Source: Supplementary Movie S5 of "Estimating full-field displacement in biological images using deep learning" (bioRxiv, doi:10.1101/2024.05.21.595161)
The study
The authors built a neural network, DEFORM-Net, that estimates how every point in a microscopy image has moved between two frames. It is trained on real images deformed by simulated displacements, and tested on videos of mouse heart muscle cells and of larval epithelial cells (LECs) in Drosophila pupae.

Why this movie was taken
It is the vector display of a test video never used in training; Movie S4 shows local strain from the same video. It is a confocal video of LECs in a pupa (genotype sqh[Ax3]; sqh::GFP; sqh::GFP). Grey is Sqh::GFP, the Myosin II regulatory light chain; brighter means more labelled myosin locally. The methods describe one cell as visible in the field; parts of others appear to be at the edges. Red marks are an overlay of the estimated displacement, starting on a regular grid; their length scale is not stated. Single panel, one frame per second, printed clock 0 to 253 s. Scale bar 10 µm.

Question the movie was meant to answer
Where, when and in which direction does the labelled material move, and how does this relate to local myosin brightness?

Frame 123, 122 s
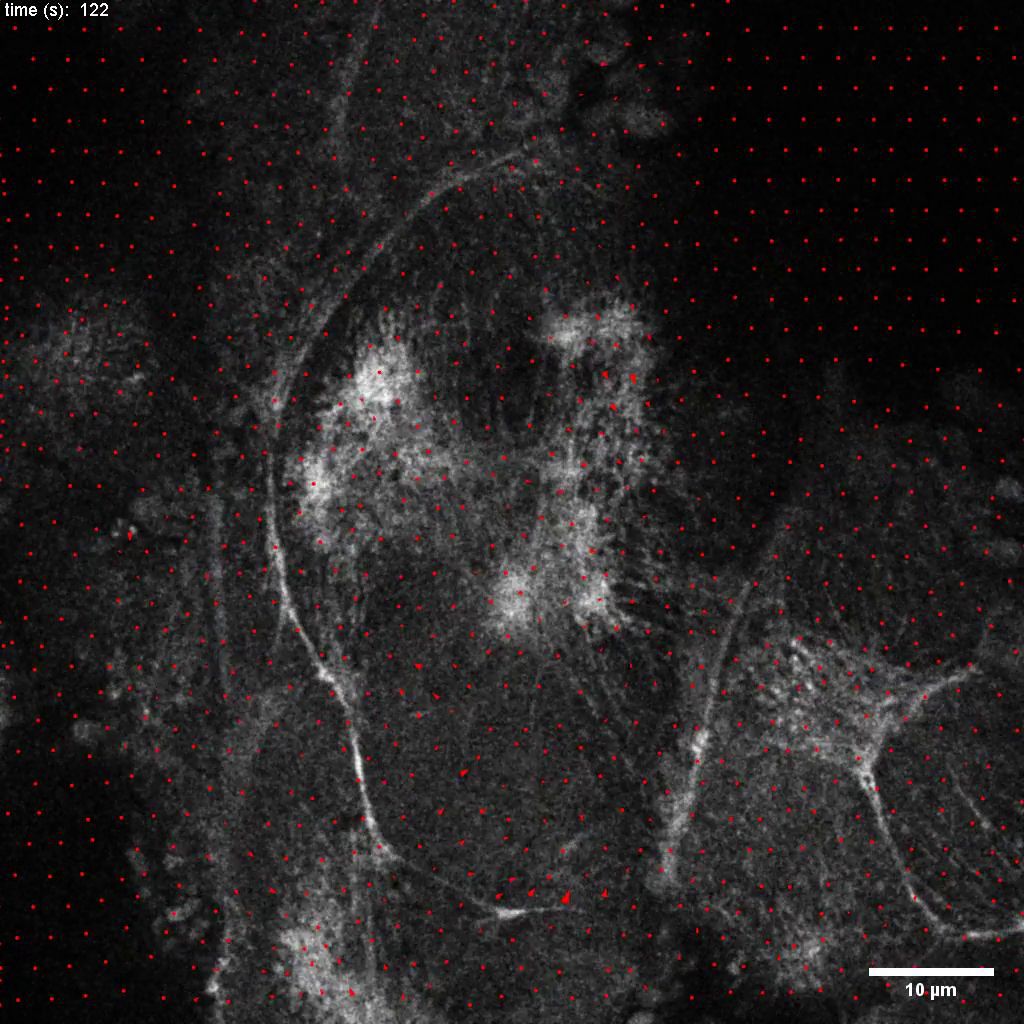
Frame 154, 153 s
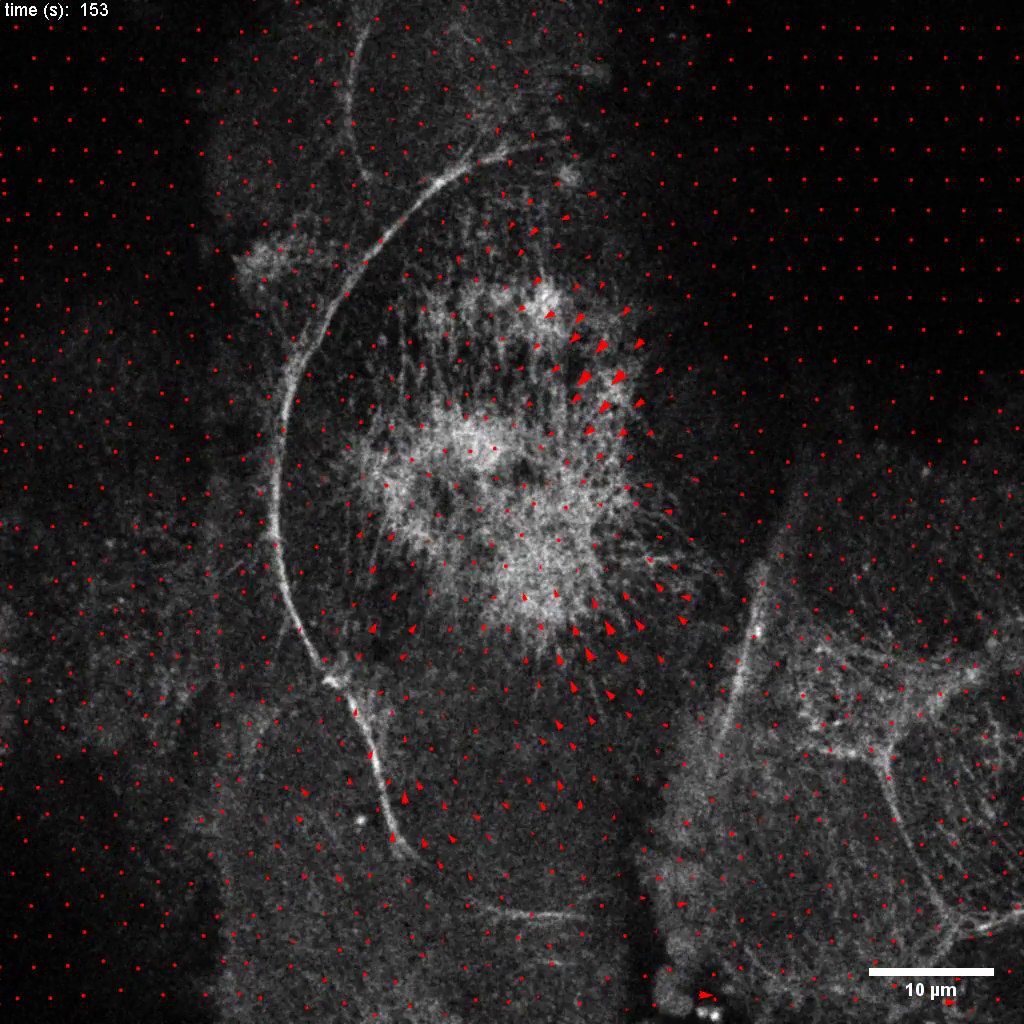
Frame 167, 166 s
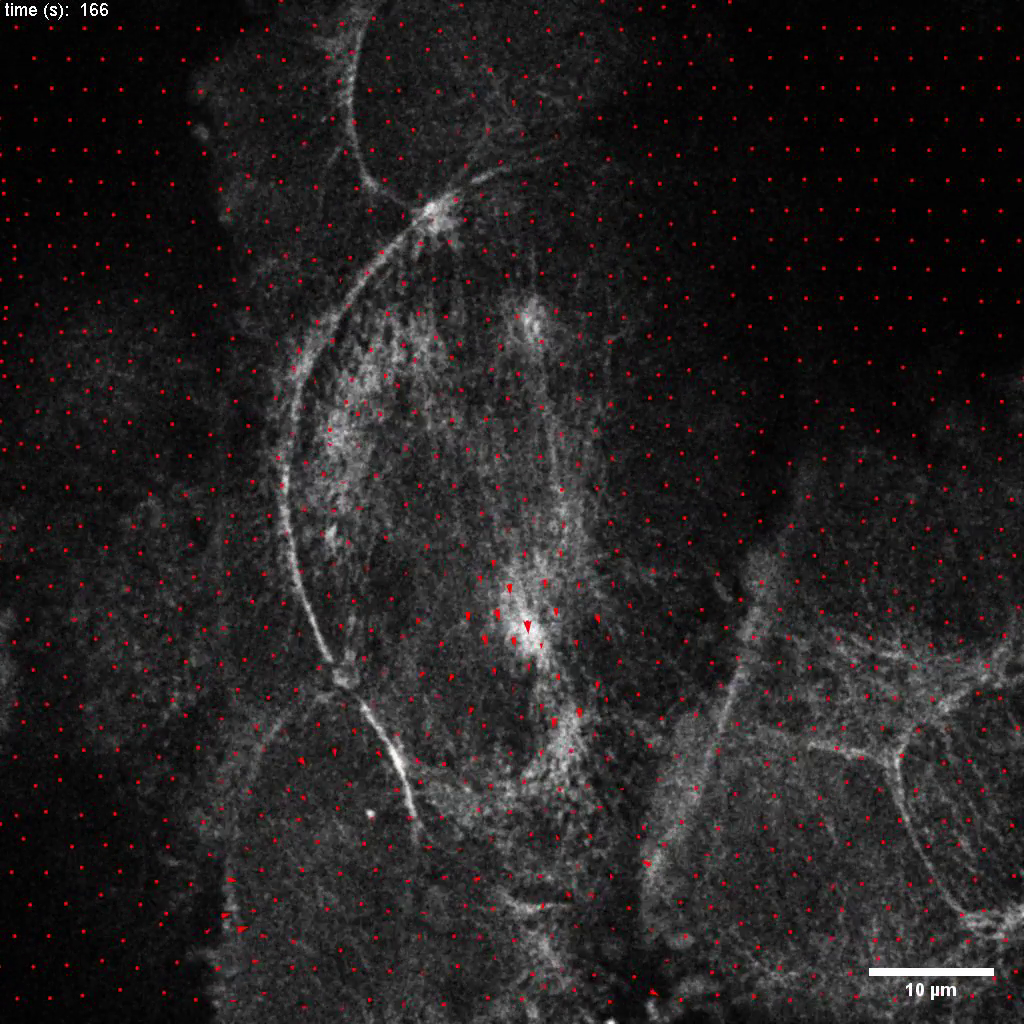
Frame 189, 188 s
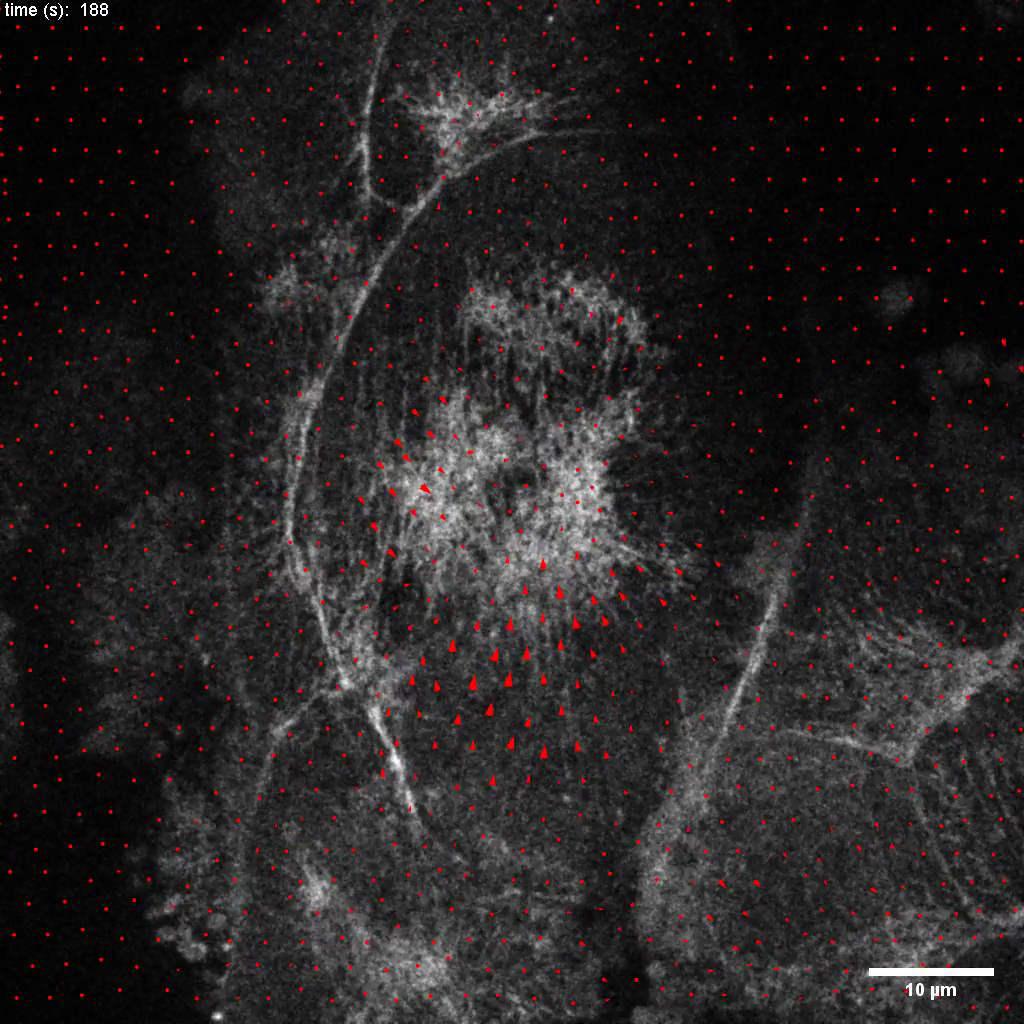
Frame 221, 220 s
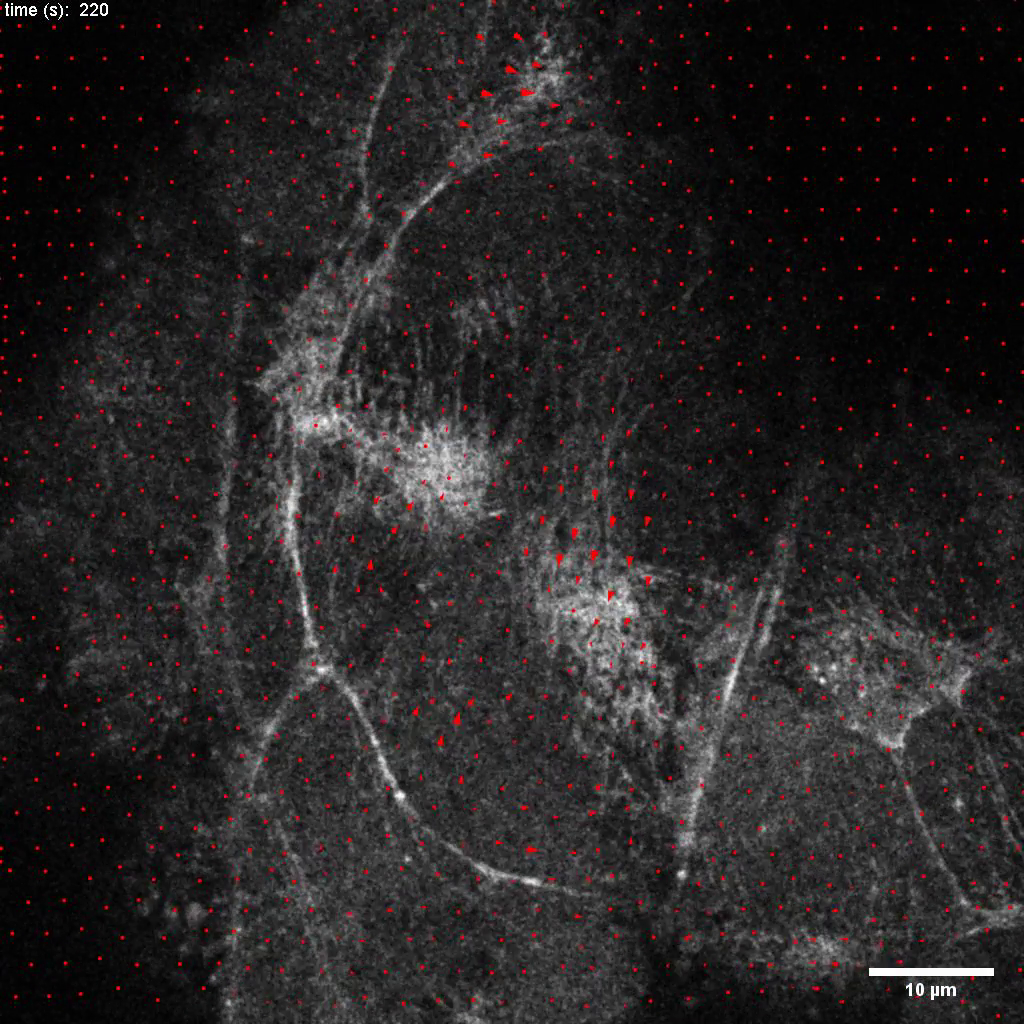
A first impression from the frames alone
Myosin activity appears to pass from the central cell into the far-end neighbour. Seen: a bright focus shifts toward the far end with a curved tail ahead of it (166 s). Myosin then thickens along the shared border, and by 173-180 s the neighbour holds broad meshwork that later lies farther from the border. A possible reverse case occurs at 0-14 s, when the neighbour's meshwork fades as a patch appears just inside the central cell. Inference: contraction or stretch at the border may trigger assembly in the next cell, giving a relay rather than only out-of-phase timing. With few cycles, coincidence is a real alternative.

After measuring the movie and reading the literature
One myosin front crosses a cell border
In one of five border episodes in a four-minute movie, myosin brightening swept smoothly from one pulsing fly cell into the next; the other four did not repeat that sweep, so the movie does not show that one cell triggers its neighbour.

No direct test of triggering is possible here: there is no membrane marker and neither cell was perturbed. The two tests that could be run, a fixed lag and a consistent direction, came out against a relay.

The larval epithelial cells pulse: myosin meshwork assembles, contracts and disperses about every 40-50 s. The first reader saw one pulse leave the central cell and enter the neighbour at 160-190 s. That sequence is real. Relative to the border, half-rise moves from frame 163 at 11 um inside to 174 at 7 um beyond, a front of 1.2-1.7 um/s, with near-perfect order (Spearman 0.99). Compression in the strain display follows the same order. Material moves tenfold slower and toward the border from both sides, which suggests, for this event, successive local assembly around a contraction and not carriage of myosin.

It is one of five border episodes. In frames 1-50 the central side came first but spread from near the border both ways. In 62-112 the neighbour came first. In 112-158 the neighbour dominated, and its far part rose before the border did. The last was too weak to order. Even in the chosen event, a patch in the neighbour was already lit at 156-164.

Across whole cells, the central body peaks every 41 s and the neighbour every 50 s. The lag between them drifts from 8 to 27 s, with no phase preference in four pulses (p = 0.71), a small sample. Two of six central pulses had no strong answer before the movie ended.

Two-way coupling stays open. Brightness beside the border tends to rise together (r = 0.39; no circular shift within 10 s matches it), yet phase-randomised surrogates (p = 0.14), peak pairing (p = 0.13) and wider lag windows (p = 0.18, 0.43) do not support it. A drive shared by several cells and overlapping cell edges are not excluded either. The one independent movie showed no crossing, but its 10 s sampling could miss one.

The source paper shows waves inside one cell and strain matching myosin; the figures and text read give no neighbour timing. Its nearest relative, PMC7132776, describes these cells' pulses, pulling by neighbours and flows under neighbours' edges. What is left as new is one timed crossing at one border. Its cause is untested, and chance adjacency of two pulsing cells is the most likely reading.

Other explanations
1. Two-way coupling at the border, 22%. For: the short-lag pairing above; neighbour expansion near 156 before compression at 175. Against: phase-randomised p = 0.14, peak pairing p = 0.13, circular shift with lags to 25 s p = 0.18 and to 45 s p = 0.43; neighbour expansion near 193 is followed only by weak compression (0.21 at 210).
2. Directed relay from central cell to neighbour, 5%. For: 2 of 5 episodes start on the central side (1-50 and 150-205). Against: 1 of 5 neighbour first, 1 of 5 neighbour-dominated, 1 of 5 not measurable; lag drift; patch already lit in the neighbour.
3. Overlapping cell edges, so that straddling myosin belongs to one cell, 10%. For: overlap under lamellipodia is published for these cells; no membrane marker. Against: signal reaches +90 px and merges with the neighbour's deep pulse. Not testable here.
4. Focus, overlay or bleaching artefact, 3%. Against: regions pulse separately, background changes about 1 grey level, saturation steady near 0.13%.

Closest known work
Nearest: PMC7132776 (opened in part). Same cell type; pulsed contractions, deformation attributed to neighbours' pulling, flows under neighbours' lamellipodia proposed as a force response. Differs: periods near 180 s (alternating foci about 90 s), and no border-crossing front or neighbour lag in the passages read. Left as new: one timed front across one LEC border.
PMC4656187 (opened in part): amnioserosa neighbour pairs with correlated, uncorrelated or anti-correlated myosin, affecting strain. Same: variable neighbour phase. Differs: tissue, no front.
PMC4445457 (opened in part): ventral furrow; neighbours more likely to contract beside ratcheted pulses. Same: neighbour coupling. Differs: tissue, statistical, many cells.
PMC12395394 (opened in part): model of stretch-activated contraction travelling between cells. Same: the proposed relay. Differs: theory only.
PMC5783953 (not opened; abstract): model of travelling actomyosin fronts.

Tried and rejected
Fixed-lag relay: not supported (r 0.40, p 0.56; lags 8-27 s; phase p 0.71 with n = 4). Consistent direction: fails, 1 of 5 ordered sweeps. Carriage of myosin at front speed: against, one event. Pairing at the border: circular shift 0 of 225 within 10 s, but p 0.14 (phase-randomised), 0.13 (peaks), 0.18 and 0.43 (wider lags). Top and bottom neighbours r 0.58 at -5 s, p 0.07, not significant; a common drive is not excluded. S3 alternation r -0.85 but p 0.51, uninformative with two similar periods. The frame 210-254 lag flips from +15 to -15 s when the border is moved 20 px, so it was dropped. Limits: neighbour cut by the frame, hand-traced border, one pupa, one border, 4-6 pulses.

